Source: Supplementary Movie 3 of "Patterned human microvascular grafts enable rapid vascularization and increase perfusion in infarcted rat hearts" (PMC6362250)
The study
The authors build microvessels in collagen gel by moulding a network of channels and lining them with endothelial cells derived from human embryonic stem cells (RUES2 line). They study these constructs in culture and after implantation on infarcted rat hearts.

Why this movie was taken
It is part of the tests of how blood interacts with the engineered vessels. Channels seeded with tdTomato-expressing endothelial cells were cultured for 4 days under gravity-driven flow, during which the cells can also grow sprouts into the gel, then washed with PBS. Citrated human whole blood, reconstituted after platelet labelling, was perfused from the inlet. This is a single brightfield view with no colour; neither tdTomato nor the platelet label is visible. The field shows part of the patterned channel and the surrounding collagen. Methods give 10x magnification and recording with no delay between frames; frame interval, clock and scale bar are not given. Untreated vessels are presumed, as no activating drug is mentioned for this movie.

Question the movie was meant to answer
When blood is perfused, where do blood cells go in the construct, and how do they move there over time?

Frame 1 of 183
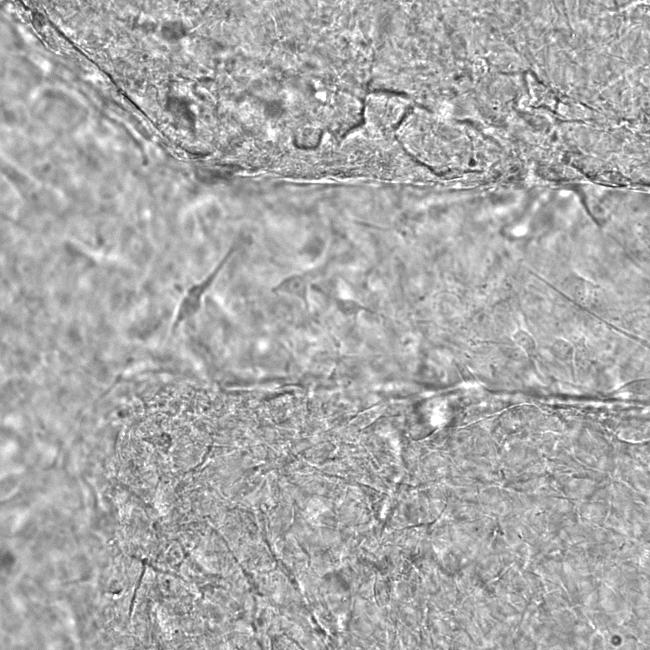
The endothelial cells, derived from human embryonic stem cells, have had four days under gravity-driven flow to line a channel moulded in collagen. Here one branch leaves a junction and runs between two blocks of gel, whose fibrous texture marks the matrix. In such constructs the endothelium should form a barrier that carries blood along the lumen while limiting contact between platelets and collagen, which is strongly adhesive for them. The cells can also invade the gel as sprouts, and if these have hollow lumens open to the channel, blood could enter them.

At this moment the lumen appears free of blood: no crowd of red cells or streaks of flow obscures it, as expected after the PBS wash. The walls are sharp, thin lines that fit a flattened lining, though brightfield cannot show whether it is continuous. Spindle-shaped and branched cells lie across the channel's width, probably endothelial cells on its floor or roof, or extending into the gel above or below. Thin processes beside the lower wall and angular, dark-edged outlines in the upper gel may be sprouts, but some could be collagen strands or gaps in the gel. Perfused blood will test which of these spaces are connected to the channel.

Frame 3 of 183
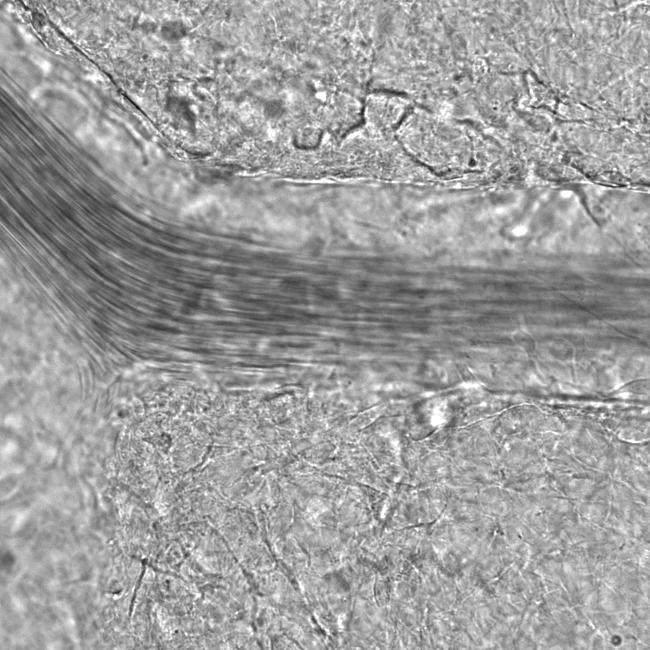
Blood now enters the branch, and its red cells travel as an ordered laminar stream, bending around the junction and running down the lumen. The lumen was still clear one frame earlier, so the front crossed the field within a single frame step. Red cells move far enough during each exposure to blur into parallel streaks. The stream is broad and dense at the junction and paler and narrower farther along the branch, so blood probably enters from the junction side.

The red cells fill the core but leave clear margins, especially along the upper wall. Fluid moves fastest in mid-channel, so blood probably displaces the PBS there first, while slower fluid lingers at the walls. A few faint streaks curve at the lower corner toward the adjoining channel, but most cells take this branch.

The wall-associated cells and processes that remain visible hold their positions despite the flow. No red cells appear in the gel or the suspected sprouts, so whether these connect to the lumen remains untested.

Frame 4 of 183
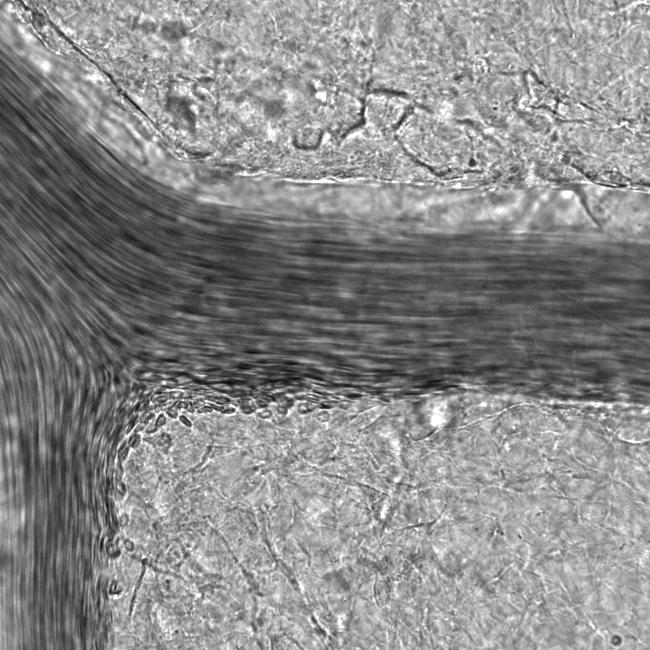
The junction now splits the blood: red cells arriving along the diagonal channel fan out into both this branch and the adjoining one, which held almost none a frame ago. So the earlier lean toward this branch was a passing stage of filling. The stream here has also widened to the lower wall, while a clear band persists along the upper wall. That fits a dividing stream, in which core cells are carried toward the dividing corner and slower, cell-poor wall fluid, probably residual PBS, follows the opposite wall.

At that corner, individual red cells are sharp discs and ovals, whereas mid-stream cells blur into streaks. Flow is therefore slowest where the streams part and at the wall. One frame cannot tell slow rolling from adhesion.

A few cells sit just beyond the wall outline, perhaps in a shallow recess or between lining and gel. None appear deeper, and the suspected sprouts remain unfilled.

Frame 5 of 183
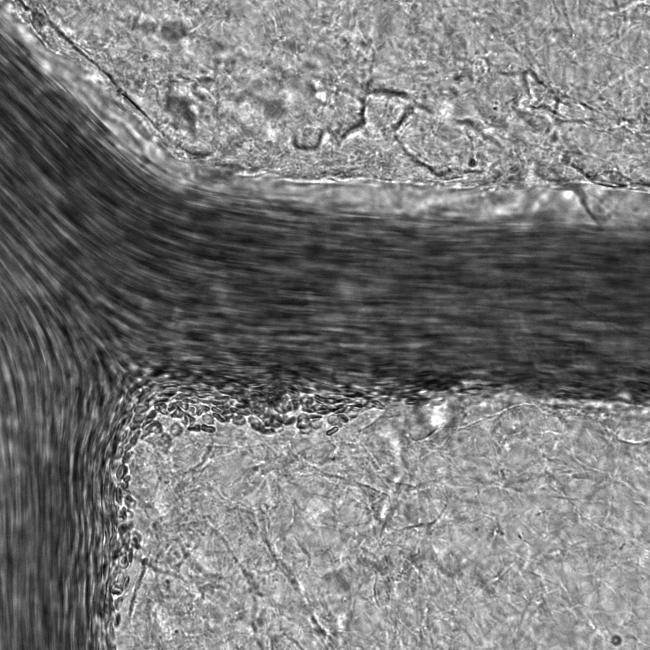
Red cells are spilling out of the main stream into a space just beyond the wall at the dividing corner. The few cells there one frame ago have become a loose cluster several cells deep along the near part of this branch, with more lined up beside the adjoining channel. This strengthens the case for a connected recess or a gap between lining and gel. Their crisp outlines show they move far more slowly than the stream. Healthy red cells adhere poorly to endothelium, so they are probably being pushed into a sheltered pocket by lumen pressure rather than binding. Cells settling on a ledge of the channel floor is an alternative.

Farther down the branch, the lower wall still bounds the stream, so entry is local. The core has become denser and the clear band along the upper wall slightly narrower, consistent with blood still washing out residual PBS. The suspected sprouts on both sides remain free of red cells.

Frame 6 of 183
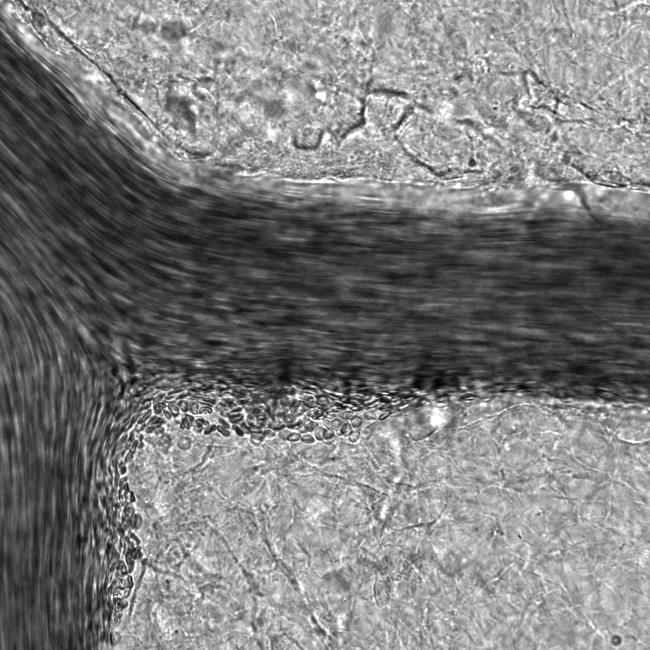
Red cells keep moving into the space beyond the wall at the dividing corner, and the cluster there is now denser, slightly deeper and extends farther along this branch. More cells also line the adjoining channel. The individual cells have changed places since the last frame, so this population is still shifting and is not a fixed, adherent layer. Speed falls steadily toward the gel: long streaks in the core, short smears at the margin, then crisp discs and ovals in the pocket. Such a gradient fits a side space open to the lumen along much of its length and fed by slow wall fluid, rather than one filled through a single hole.

The outermost cells stop along a fairly smooth edge, with gel fibres undisturbed beyond it. Collagen pores are normally much smaller than a red cell, so the matrix itself probably halts them. Whether endothelium covers that edge cannot be seen. The suspected sprouts remain empty, and the clear band along the upper wall persists.

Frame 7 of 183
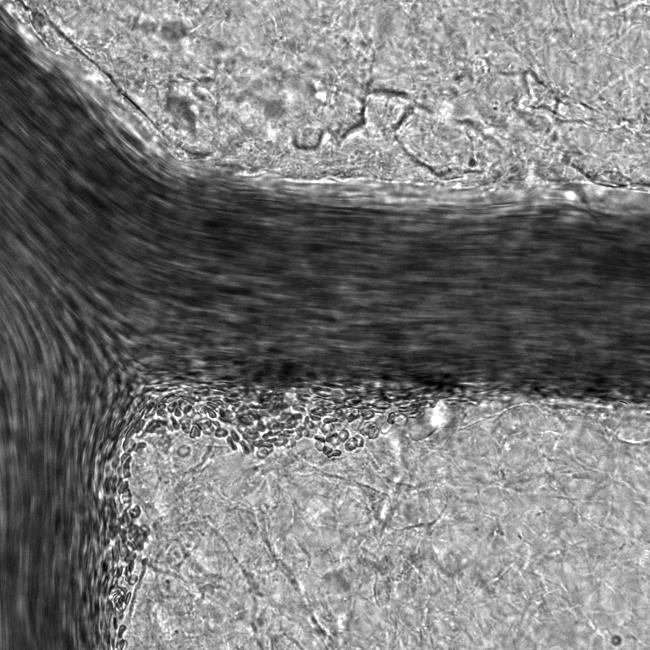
Red cells are advancing farther from the channel: the front of the cluster beside this branch has moved about one to two cell widths deeper and now bulges in uneven lobes. Cells along the adjoining channel have also edged outward. The smooth edge I took for the collagen limit was therefore only a temporary front, so the barrier must lie deeper or be giving way.

The gel fibres ahead of the front keep their positions, and the cells stay crisp and mostly separate, as if spread in a thin layer. Both fit cells slipping into a narrow space above or below the visible matrix, perhaps a seam between gel layers that lumen pressure is opening, rather than pushing through collagen pores. A broad, open sprout base is less likely given the wide front, but brightfield cannot exclude it. The lobes suggest uneven resistance.

Fast flow stays confined to the lumen, and the suspected sprouts in the upper gel remain free of red cells.

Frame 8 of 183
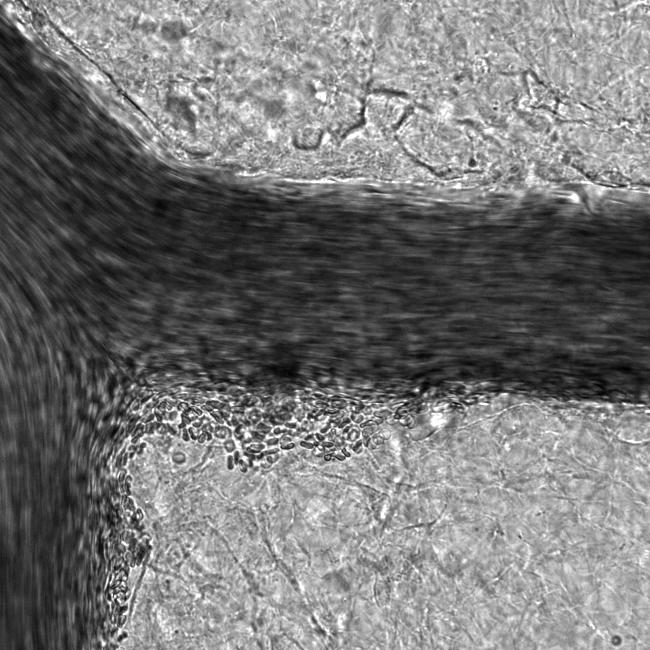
Red cells continue to fill the space beside this branch, but unevenly: the lobe nearer the junction has moved about one cell width deeper, while its neighbour has hardly advanced and instead become more crowded as the notch between them fills. This fits slow, pressure-driven filling of a gap with variable resistance. Cells have also spread a little farther along the branch. A lone pale ring ahead of the front has shifted slightly deeper; it may be a red cell at another focal level. Gel fibres stay in place, still favouring a thin seam over collagen penetration.

In the lumen, streaks around the junction are shorter and more cells are individually visible near the dividing corner, so flow has probably slowed there. Even so, red cells now streak through much of the clear band along the upper wall, as blood displaces the slow residual PBS. None has crossed that wall, and the suspected sprouts above it remain unfilled.

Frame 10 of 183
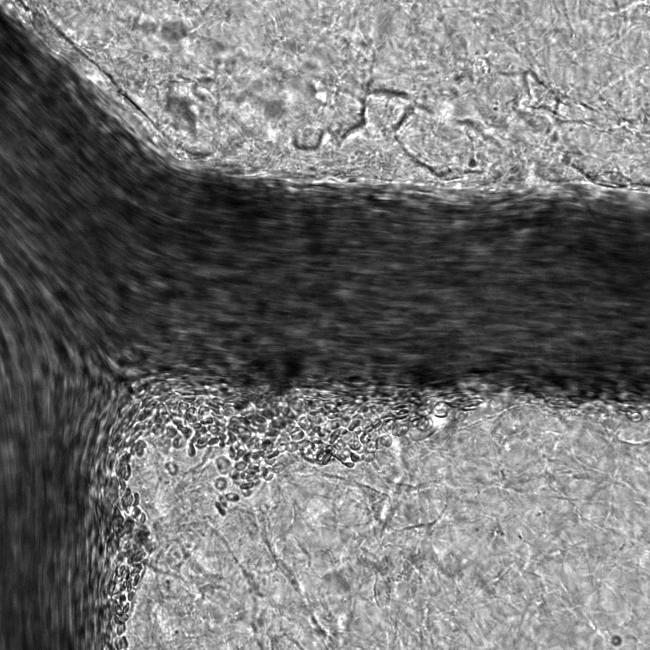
Red cells are now advancing mainly along one path. From the lobe nearer the junction, a tongue has extended about three to four cell widths deeper over two steps, tapering to one or two cells at its tip, while the neighbouring lobe has held its front and grown more crowded. A front spreading through a uniform seam should stay broad, so resistance must be lower along this track. It could be a fold in the seam, a cleft in the gel or the lumen of a sprout. The tip points toward a pair of faint, roughly parallel lines that have been in the gel since before blood arrived. They could be the sides of a hollow sprout, but no cell is yet between them.

The cells at the tip remain crisp and separate, which fits slow advance with the displaced fluid rather than clotting. Farther down the branch, a few cells now also lie just outside the lower wall.

Along the upper wall, blood has nearly closed the clear band, yet no red cells have entered the suspected sprouts above.

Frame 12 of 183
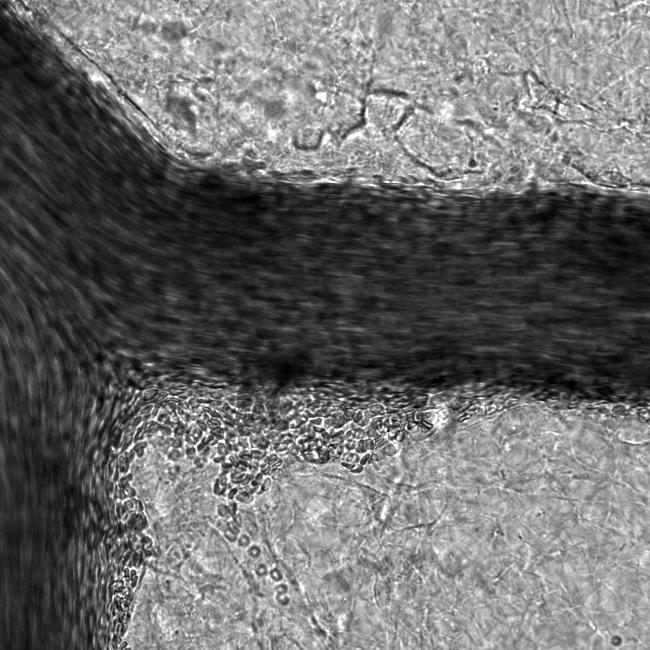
Red cells have broken out of the tongue and are travelling one behind another into the gel, the strongest sign yet that they have found a preformed, tube-like path. The first cells appeared ahead of the tip one frame after the last note, and the file has now reached about ten cell widths beyond the earlier tip, faster than the tongue advanced before. It runs between the two faint, roughly parallel lines that were already in the gel before blood arrived. They are probably the sides of a hollow endothelial sprout opening from the pocket. A cleft remains possible, since the lining is unlabelled and the lines lie farther apart than the file is wide.

The cells are rounded and separated by gaps, so they are being carried in fluid rather than squeezed or clotting. The neighbouring lobe has barely advanced.

A few cells also appear just outside the upper wall near the junction, perhaps a second small pocket, but the suspected sprouts there remain unfilled.

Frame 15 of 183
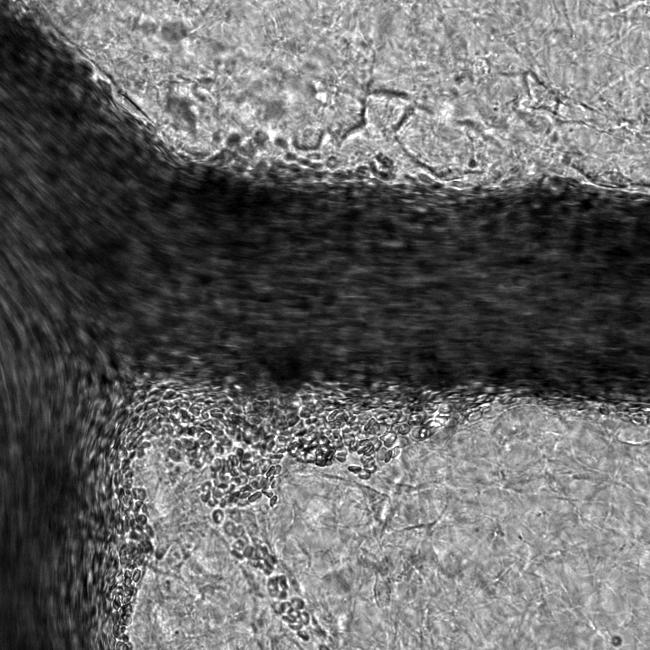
Red cells are filling the path into the gel, turning the single file into a column two to three cells wide. Its leading cells neared the field's edge within one frame and more followed close behind. The column stays between the two faint lines and follows their slant, so these probably are the walls of a hollow sprout, though a cleft lined by nothing could look similar. Its far end lies outside the view, so it is not yet clear whether it is open or blind. Gaps persist near the entrance, so supply is uneven. Clotting is less likely, because the cells keep rearranging and the blood is citrated.

Flow in the main lumen has slowed meanwhile: red-cell streaks are now about half as long as when blood arrived. Blood is more viscous than the PBS it replaces, so filling the network would probably raise its resistance; a falling driving pressure could do the same.

The second pocket is now clear. Red cells crossed the upper wall near the junction and spread along it, up to the base of the nearest angular outline. Some are blurred, so they lie at another depth. None is convincingly inside that outline.

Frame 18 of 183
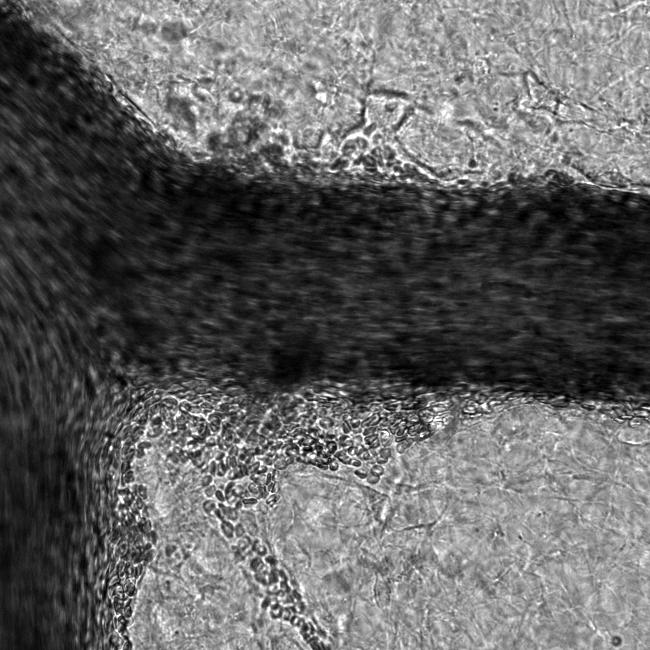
Red cells are now pressing into the base of the angular outline above the upper wall. The few cells beside it have become a packed, wedge-shaped group that narrows toward the gap between its dark edges, and one or two small round profiles lie within that gap. This is the first good evidence that the outline encloses a space open to the channel, probably a hollow endothelial sprout with a wide base. Its narrower part remains mostly empty, so the passage may be tight or blind. Nearer the junction, the blurred group has also spread deeper into the gel at another focal level, so blood is escaping there in three dimensions.

Beside the lower wall, the column in the gel is now nearly continuous from its entrance to the field's edge, still held between the same two lines. Resupply has closed most of the entrance gaps, while the neighbouring lobe has mainly grown more crowded. Such selective filling favours preformed paths over general leakage through collagen, although an unlined cleft cannot be excluded.

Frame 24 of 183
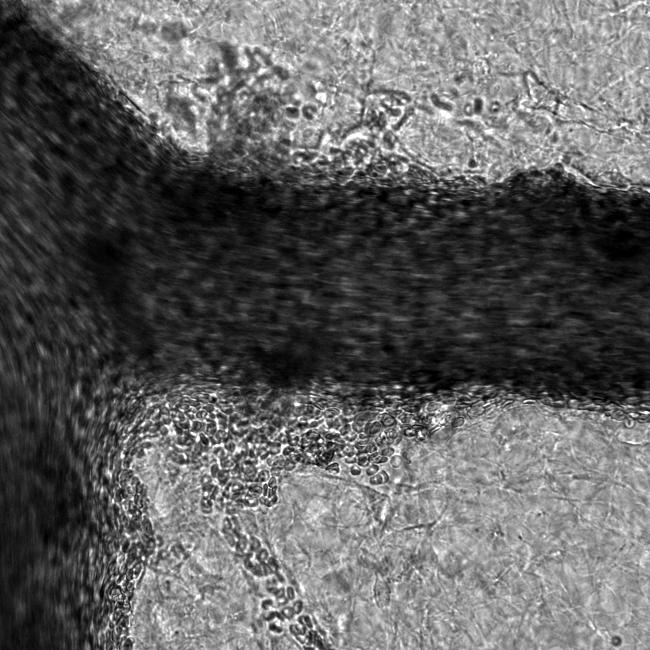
Red cells have passed the angular outline and are moving on into the gel, so this passage is not blind at its neck. As more cells filled its narrow part, a few appeared singly beyond its far side, and they now lie strung out parallel to the channel, toward the next branched structure. This supports a hollow sprout that continues onward. These cells are dark and blurred, so the path probably leaves the focal plane; leakage into a seam at that level remains possible.

Nearer the junction, the blurred group has fanned several cell widths deeper, with no guiding walls visible, which fits a broad cavity or seam better than a narrow tube. Farther down the branch, blood fills a small dome-shaped recess in the upper wall, perhaps another sprout base. Fixed dark areas now stand out within the lumen, at the junction and by the lower wall. They are probably red cells collecting above or below the stream, perhaps in recesses of the roof or floor.

Below the branch, cells in the column are streaming away from its mouth, by roughly two to three cell diameters per frame. The thin start of the column therefore reflects cells being carried off as well as uneven entry.

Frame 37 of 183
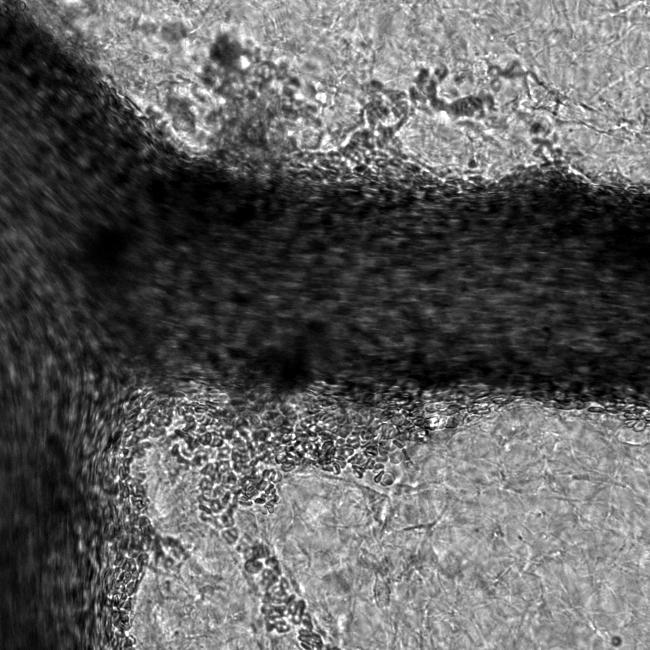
Red cells are entering a third path into the gel: the dome-shaped recess in the upper wall has begun sending cells upward in a short file toward the branched structure above it. This supports my guess that the dome is a sprout base, since such a narrow file is hard to explain by general leakage.

Beyond the angular outline, the strung-out cells have been joined by others and now form a clump and a ribbed, closely stacked row. Cells therefore arrive faster than they leave. The ribbing may be rouleaux, the reversible face-to-face stacking that plasma proteins promote at low shear, though a tight lumen could also align them. Dark profiles from this side now reach the near end of the branched structure, ahead of the file from the dome.

Nearer the junction, the blurred group has condensed at its far tip into a dark clump, probably cells piling up at a dead end. Below the branch, by contrast, the column keeps streaming away from its mouth at about one and a half cell diameters per frame. A blind tube could not take up cells at this rate for long, so it probably has an outlet beyond the field. In the neighbouring lobe, a dense group against the gel has largely stopped rearranging.

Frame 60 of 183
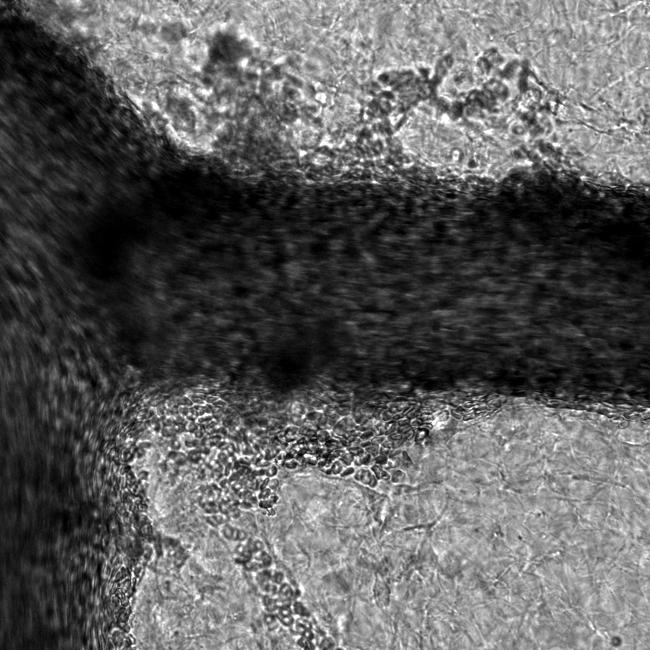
Red cells have nearly filled an arch around an island of gel, entering it from both ends. Cells from the angular outline still move in through its neck and toward the dome, while the file from the dome has climbed toward them at up to about two pixels, a fraction of a cell, per frame. Along the inner side of the arch a clear gap of one or two cells still separates the two fronts. The pattern suggests two hollow sprouts that converge, although overlap at different depths could look similar. Both mouths open onto the same channel, so the pressure difference between them is probably small; plasma seeping into the collagen could draw cells in from each side. The stacked row has changed shape and another has formed beside it, fitting reversible rouleaux or crowding rather than clotting.

A single bright oval body has left the channel wall and entered the gel island, the only cell there. It is probably a red cell in a narrow passage at another focal level, though a leukocyte is possible.

The thin processes beyond the arch remain unfilled and may be solid tips or fibres. Below the branch, the column goes on streaming outward, while the clump at the tip of the group near the junction barely moves.

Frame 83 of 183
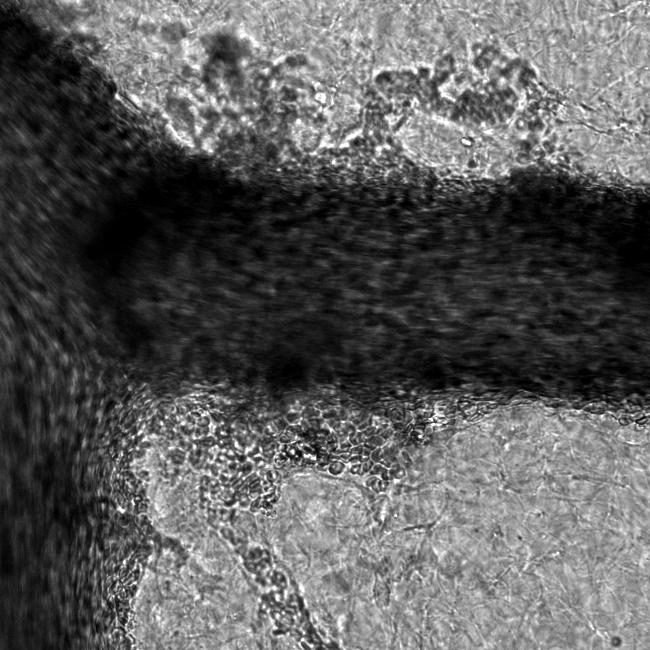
Red cells are now doing different things in different spaces. In the arch, cells still enter through the neck of the angular outline and creep toward the dome, but the limb rising from the dome has stalled. The row between them has therefore broadened into a dense, ribbed patch several cells deep. Cells keep arriving with little visible exit, probably because plasma seeps into the collagen and concentrates them. Their shifting alignment favours low-shear rouleaux or crowding over a fixed clot, but individual contacts cannot be resolved. The arch's crest has crept outward by about one cell.

Below the branch, cells in the column still stream away from the pocket, by about one and a half cell diameters per frame, so this is continuing through-flow and not just exchange. In the pocket feeding it, some cells have become aligned in close ranks.

Other cells have stopped: those at the far tip of the group near the junction and along the pocket's edge at the dividing corner now keep their places. The bright body in the gel island has come to rest about three to four cell widths from the wall, as if its passage had become too tight. Most of the gel still excludes red cells.

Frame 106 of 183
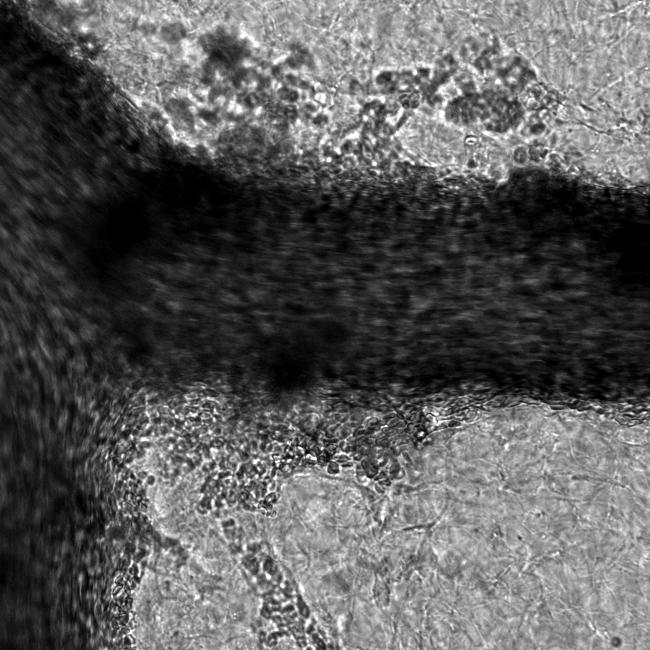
Red cells have joined the two sides of the arch: the clear gap on its inner side closed about two thirds of the way through this interval. The direction is now clearer. Cells keep entering through the angular outline and moving toward the dome, and once the gap closed those in the dome's limb, which had climbed and then stalled, began to drift slowly back toward their mouth. That limb has thinned to separate cells and small groups, consistent with drainage toward the channel. Meanwhile the stacked patch has tightened into a compact, ribbed oval, which fits cells concentrating in a slack part of the loop as rouleaux or by crowding. The crest creeps outward by less than a cell.

At the inner end of the angular outline, a crisp cell that settled early in the interval has been joined by another, while neighbours stream past. They are probably lodged or adherent, perhaps with platelets.

Below the branch, the column still streams outward between its two lines, unevenly packed but without visible reversal. The neighbouring lobe has only become denser at its edge. Along the wall facing the dividing corner, a few more cells have come to rest.

